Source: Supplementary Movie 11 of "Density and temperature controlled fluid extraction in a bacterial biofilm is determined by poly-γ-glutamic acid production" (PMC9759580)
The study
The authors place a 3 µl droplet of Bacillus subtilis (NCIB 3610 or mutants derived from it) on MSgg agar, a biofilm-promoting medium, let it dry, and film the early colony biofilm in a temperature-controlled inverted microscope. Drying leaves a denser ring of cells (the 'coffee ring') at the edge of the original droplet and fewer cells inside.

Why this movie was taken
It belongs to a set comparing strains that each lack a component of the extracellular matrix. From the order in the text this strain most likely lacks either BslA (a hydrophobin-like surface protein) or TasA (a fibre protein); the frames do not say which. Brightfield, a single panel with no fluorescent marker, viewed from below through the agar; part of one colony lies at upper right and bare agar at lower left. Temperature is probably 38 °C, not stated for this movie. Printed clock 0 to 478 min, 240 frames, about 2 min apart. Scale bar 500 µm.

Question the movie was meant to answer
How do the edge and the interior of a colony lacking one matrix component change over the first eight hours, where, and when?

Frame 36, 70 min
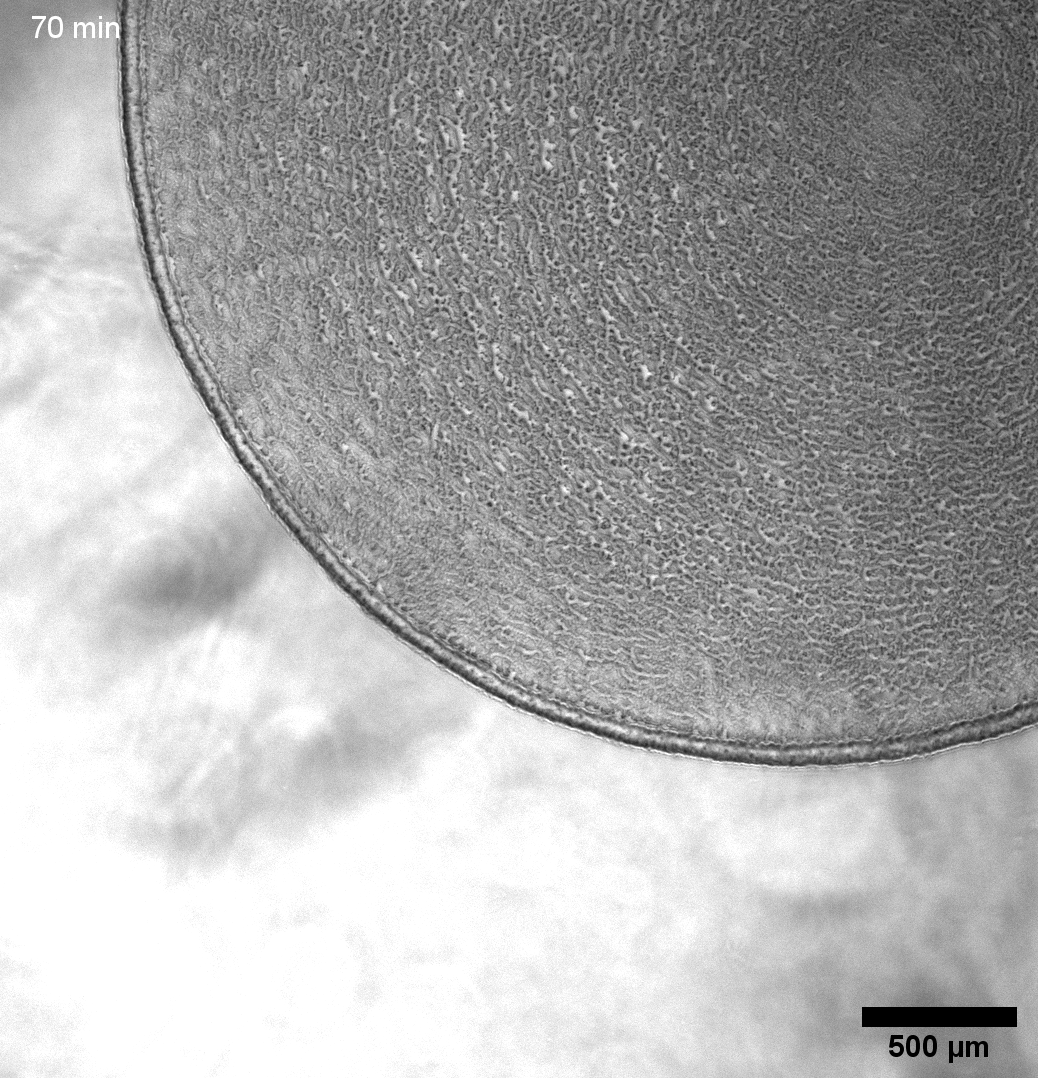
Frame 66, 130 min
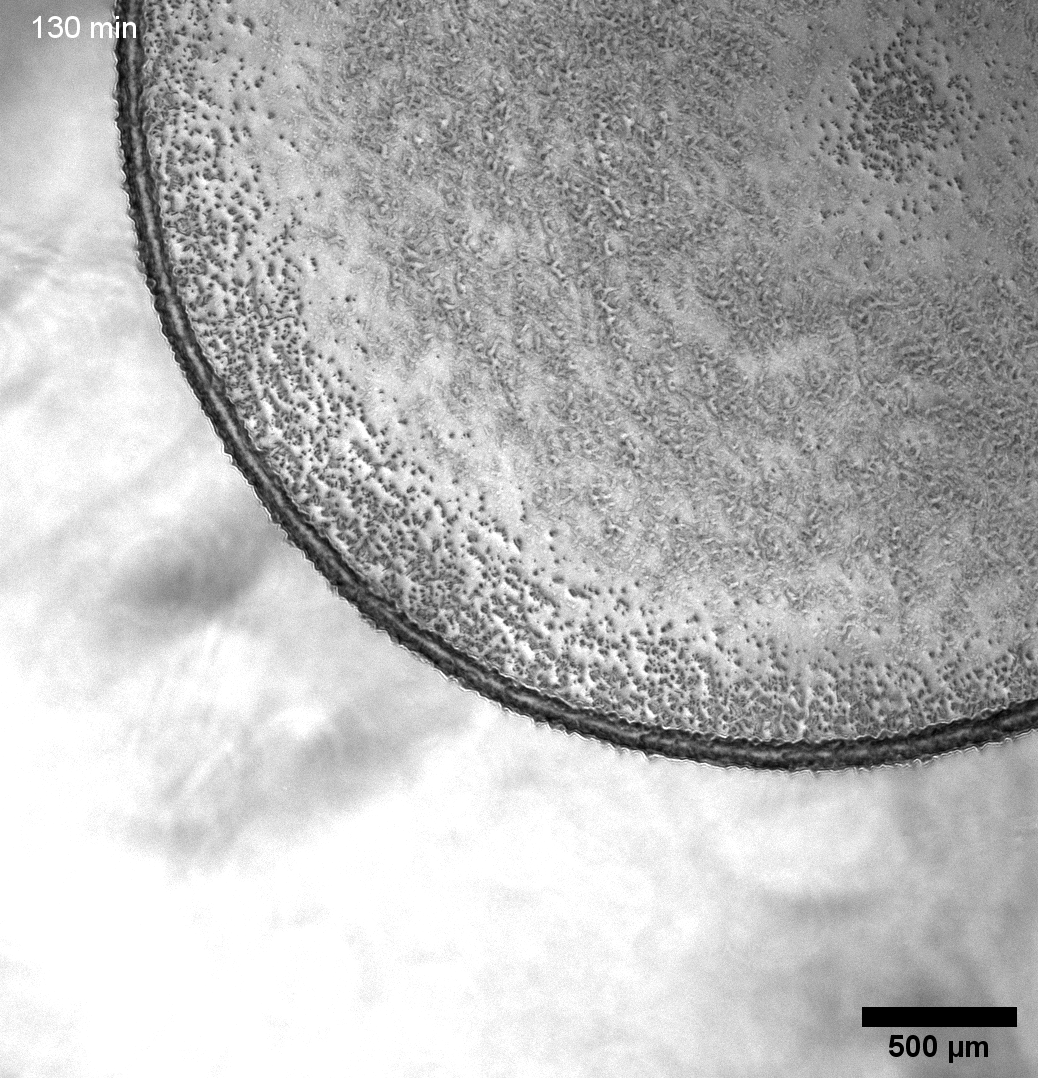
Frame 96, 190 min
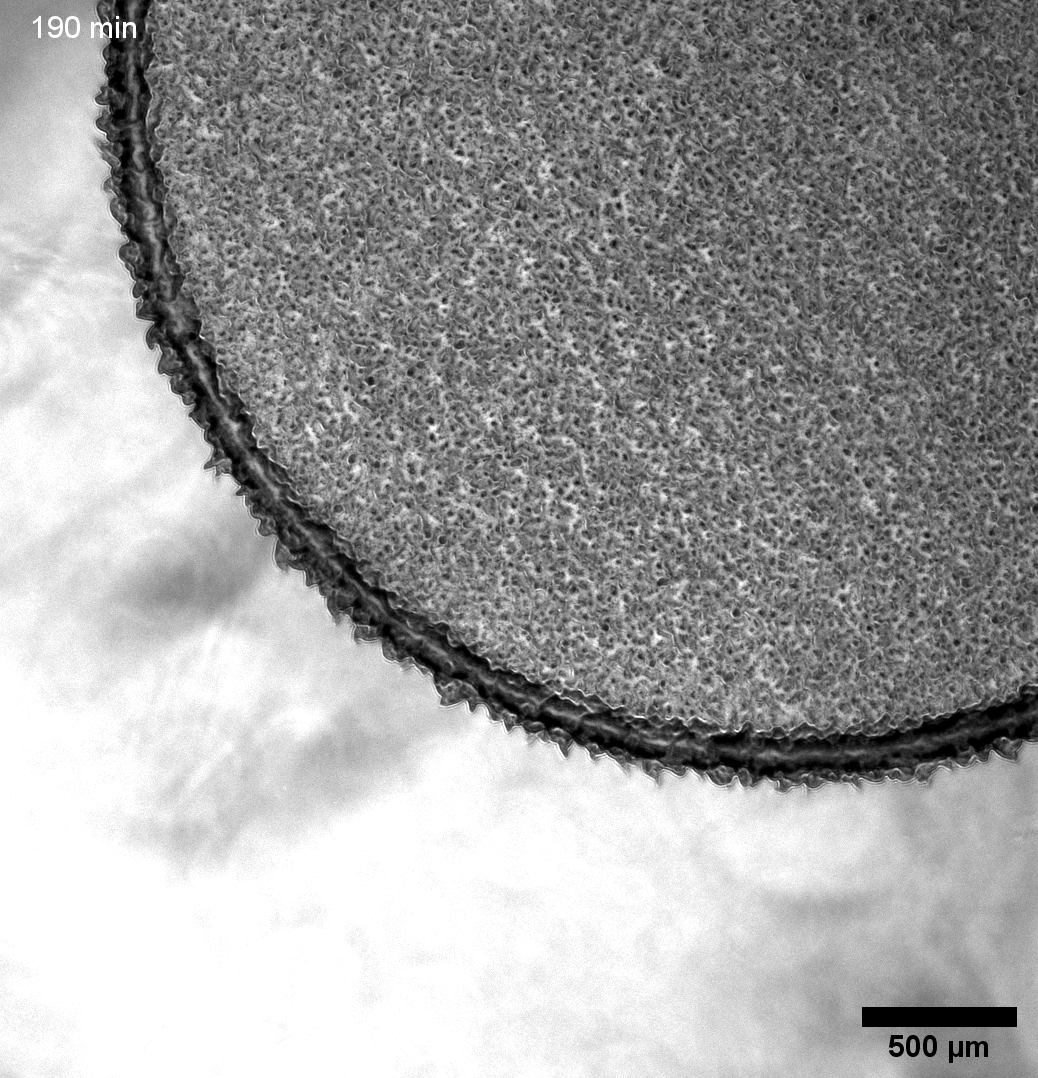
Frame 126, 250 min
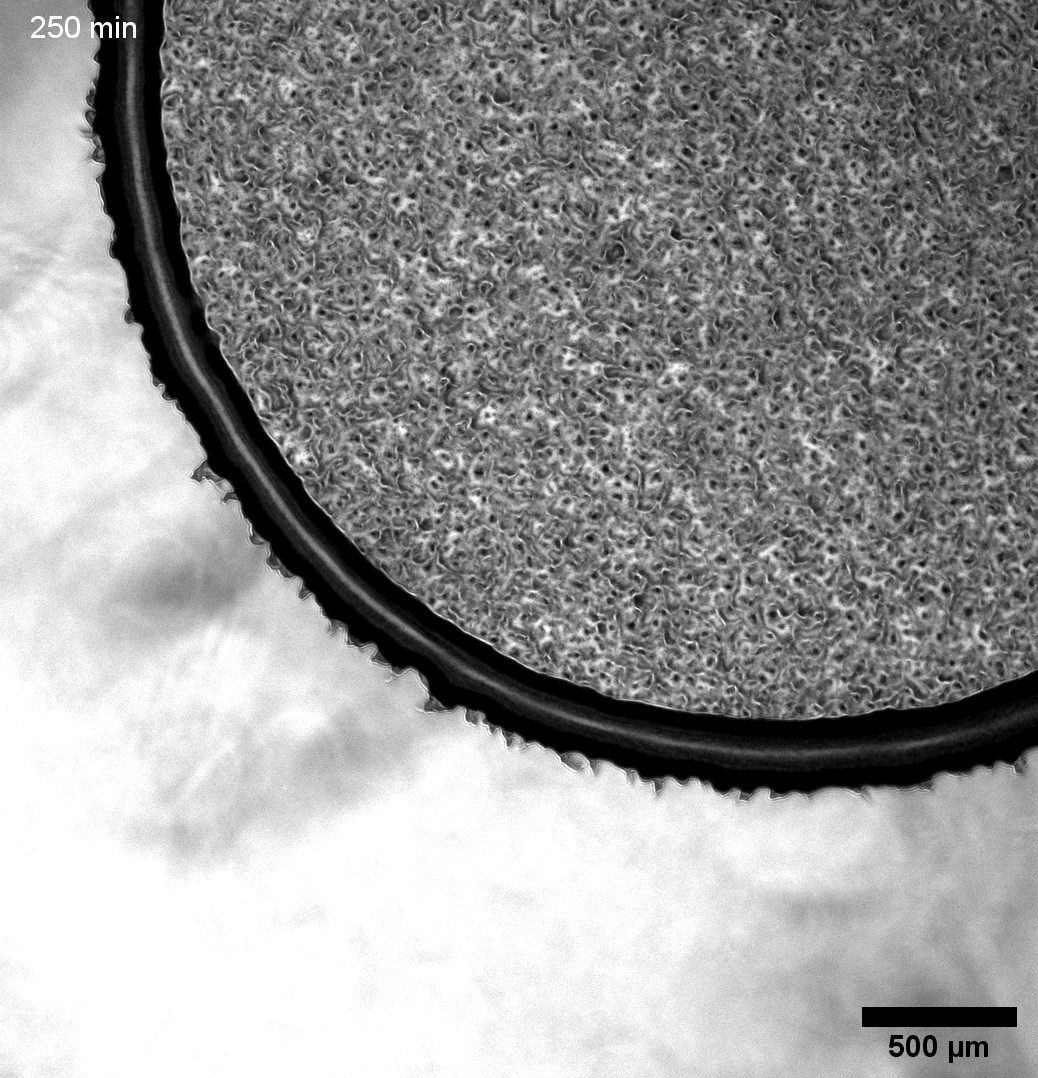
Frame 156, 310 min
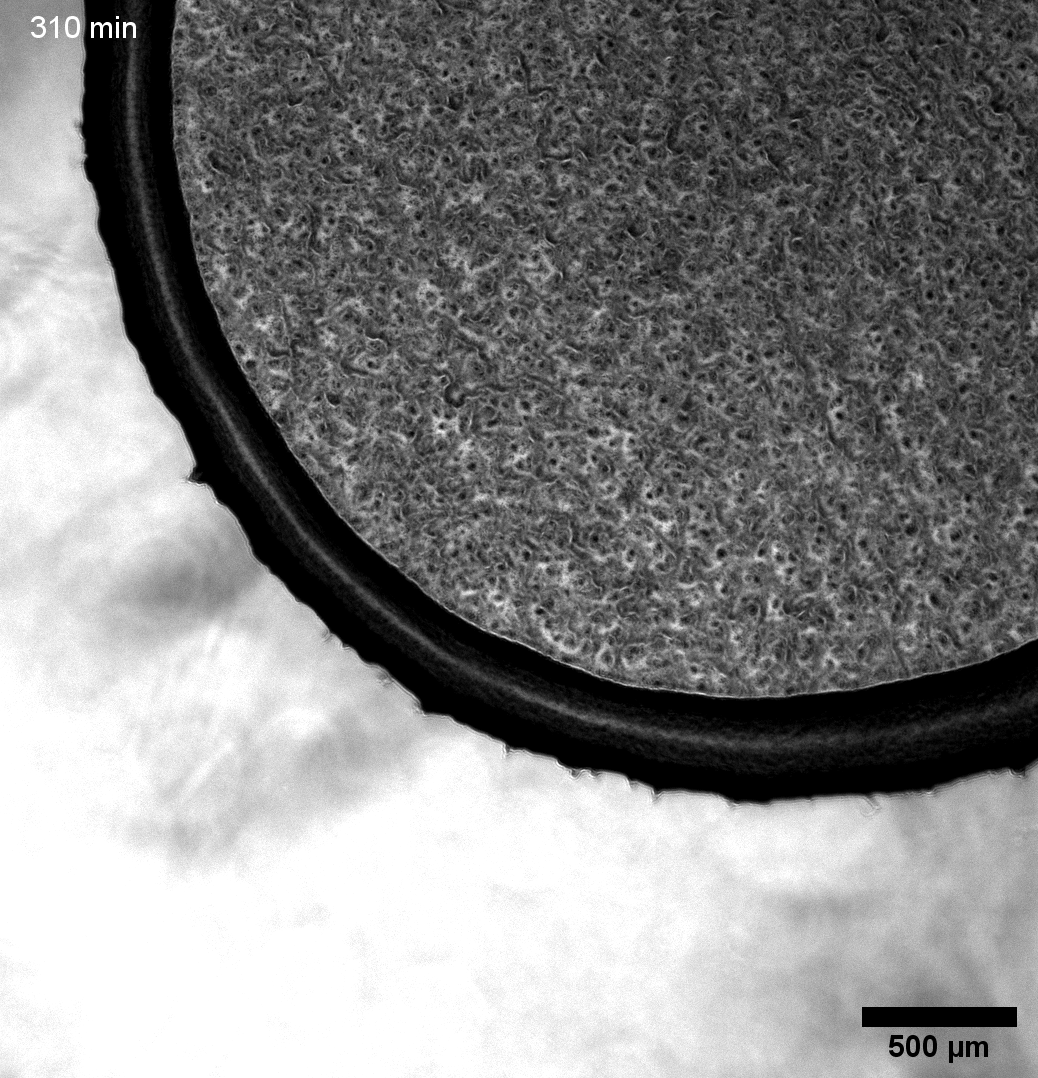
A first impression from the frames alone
The granular ring turns into a smooth rounded ridge within roughly 25 minutes along the whole visible arc. Seen: at 190 min the ring is rough and granular; by 204 min a bright central line and dark flanks are forming; by 218 min the band is smooth and continuous with a lens-like profile, while the fringe outside and the mat inside keep their texture. Inference: such a fast, near-synchronous smoothing suggests a threshold at which the dense ring becomes wet or fluid enough for surface tension to round it, perhaps by osmotic swelling, rather than gradual stacking alone. Since it occurs here, it apparently does not require the missing component.

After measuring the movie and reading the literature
Colony's rough outer ring becomes a smooth ridge
About three and a half hours after a drop of Bacillus subtilis dries on agar, its rough, crowded outer ring turns within about 20 minutes into a smooth ridge along the whole visible edge, most likely because the ring has drawn up water, as the source paper already reports for this same movie.

When a drop of Bacillus subtilis dries on agar, cells pile up in a ring at its edge. In this movie the ring stays rough for over three hours, then becomes a smooth ridge. The first reader saw this correctly.

Three things cannot be tested here: no height was recorded, water was not measured, and no movie of the mutant without poly-gamma-glutamate was supplied. One test of fluidity went against a simple liquid switch: through the smoothing, the remaining pattern in the ring persists from frame to frame (corrected correlation 0.98-1.0 until 240 min) and turns over faster only at 260-320 min. So rounding by surface tension at 205 min is unproven, and swelling without flow is possible.

What is seen is firm. Crest roughness fell from about 22 to 7 grey levels, centred on 205 min, taking 18-23 min, in 50 of 50 arc segments, between 193 and 214 min. The mat inside kept its texture, the fringe outside kept it until covered by the ridge, and the crest never clipped, although the dark flanks did. The bright midline was already present and only sharpened. Edge growth slowed from 0.95 to 0.36 um/min with a break at 206 min, without stopping.

The same measurement finds the change in the wild type (190 min, 23 of 23 segments) and bslA (198 min, 24 of 24): with tasA, 3 of 3 measurable movies, one colony each. By eye, sinR shows an irregular smooth rim, and a strip without a ring smooths through its interior.

Water uptake by the dense ring is the best explanation, about 80%. Growth alone explains the slow earlier darkening but not a fast loss of texture without crest darkening. Which molecule draws the water is the paper's evidence, not mine: strains without pgsB show no pause in expansion, surfactin mutants do. Against it, the paper's own gel shows abundant poly-gamma-glutamate at 50 C but not at 38 C.

The paper already reports the event. Supplementary Fig 8 uses stills of this movie, names tasA, and colours the smooth ring at 228 min as fluid influx, against a rough ring at 186 min; Fig 6 draws a domed ring taking up water. A later preprint describes swollen, droplet-like colonies. What remains is kinetics: the short duration, the spread along the arc and the lag of pattern turnover. That is a modest refinement. Applying the texture measurement to the authors' pgsB and 30 C recordings would test the cause.

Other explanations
1. Growth alone: stacking fills gaps and hides texture. For: gradual darkening and slowly rising midline contrast since ~100 min; persistent pattern through 240 min. Against: texture lost in ~20 min while the crest does not darken (mean 78 to 82), with an edge-speed break at the same time. About 15%.
2. Swelling of an elastic gel without flow. For: pattern correlation near 1 through the transition. Against: paper's motile, bead-carrying zone, but that was seen at ~200 min to 4.5 h in wild type. A form of water uptake; cannot be separated here from a liquid ring.
3. Water drawn by another agent. For: PGA not seen on the gel at 38 C. Against: srfAA and epsA-O keep the plateau, pgsB strains lose it. About a third, within water uptake.
4. Onset of swimming mixes texture away. Against: pattern turnover rises an hour after smoothing. Unlikely as the first cause, about 3%.
5. Focus, light or display scaling. Against: textured mat and fringe, stable background, unclipped crest, repeat in two movies. About 2%; clipping does exaggerate the flanks.

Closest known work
Nearest: PMC9759580 (source, opened): same event, same movie, same broad explanation. Left as new: the ~20 min duration, 21 min spread along the arc, the match with an edge-speed break in the tasA movie, and the lag of pattern turnover.
PMC12934947 (opened, passages): PGA swells B. subtilis colonies to droplet-like; PGA plus EPS colonies are fluid only at outer edges; later times, different strain, OCT heights.
PMC4616241 (opened, passages): B. subtilis colonies take up agar water and become convex under surface tension; swarming medium, whole colony.
PMC4850448 (opened, passages): Staphylococcus aureus colonies extract water and float; other organism.
PMC9486643 (opened, passages): same parent and matrix mutants at 30 C; argues expansion is by division, not swelling; passages read show no ring smoothing.
PMC4613199 (listing only): fluid film over a swarm.

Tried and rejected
Went against my reading: noise-corrected 2-min correlation does not fall during the smoothing, so my earlier use of the raw fall (0.98 to 0.75) as support for liquid at the transition is withdrawn. PGA not seen on the gel at 38 C. Brightness-versus-onset correlation weakens after removing angle (0.65 to 0.42); ring width did not predict onset (rho -0.26, p 0.07). Edge slow-down is not a full stop, and speed later varies (0.66 um/min at 280-330, 0.40 at 340-400 min), so it is a weaker plateau than the paper plots for its strains. Raw 10-min correlation had already begun to fall at 188 min, which mostly reflects fading texture.
Rejected methods: darkness threshold for onset gave false times of 250-470 min, replaced by texture fits; flank texture dropped because of clipping. First bslA fit included scale bar and bad tracing, redone. First script of the recheck had a syntax error.

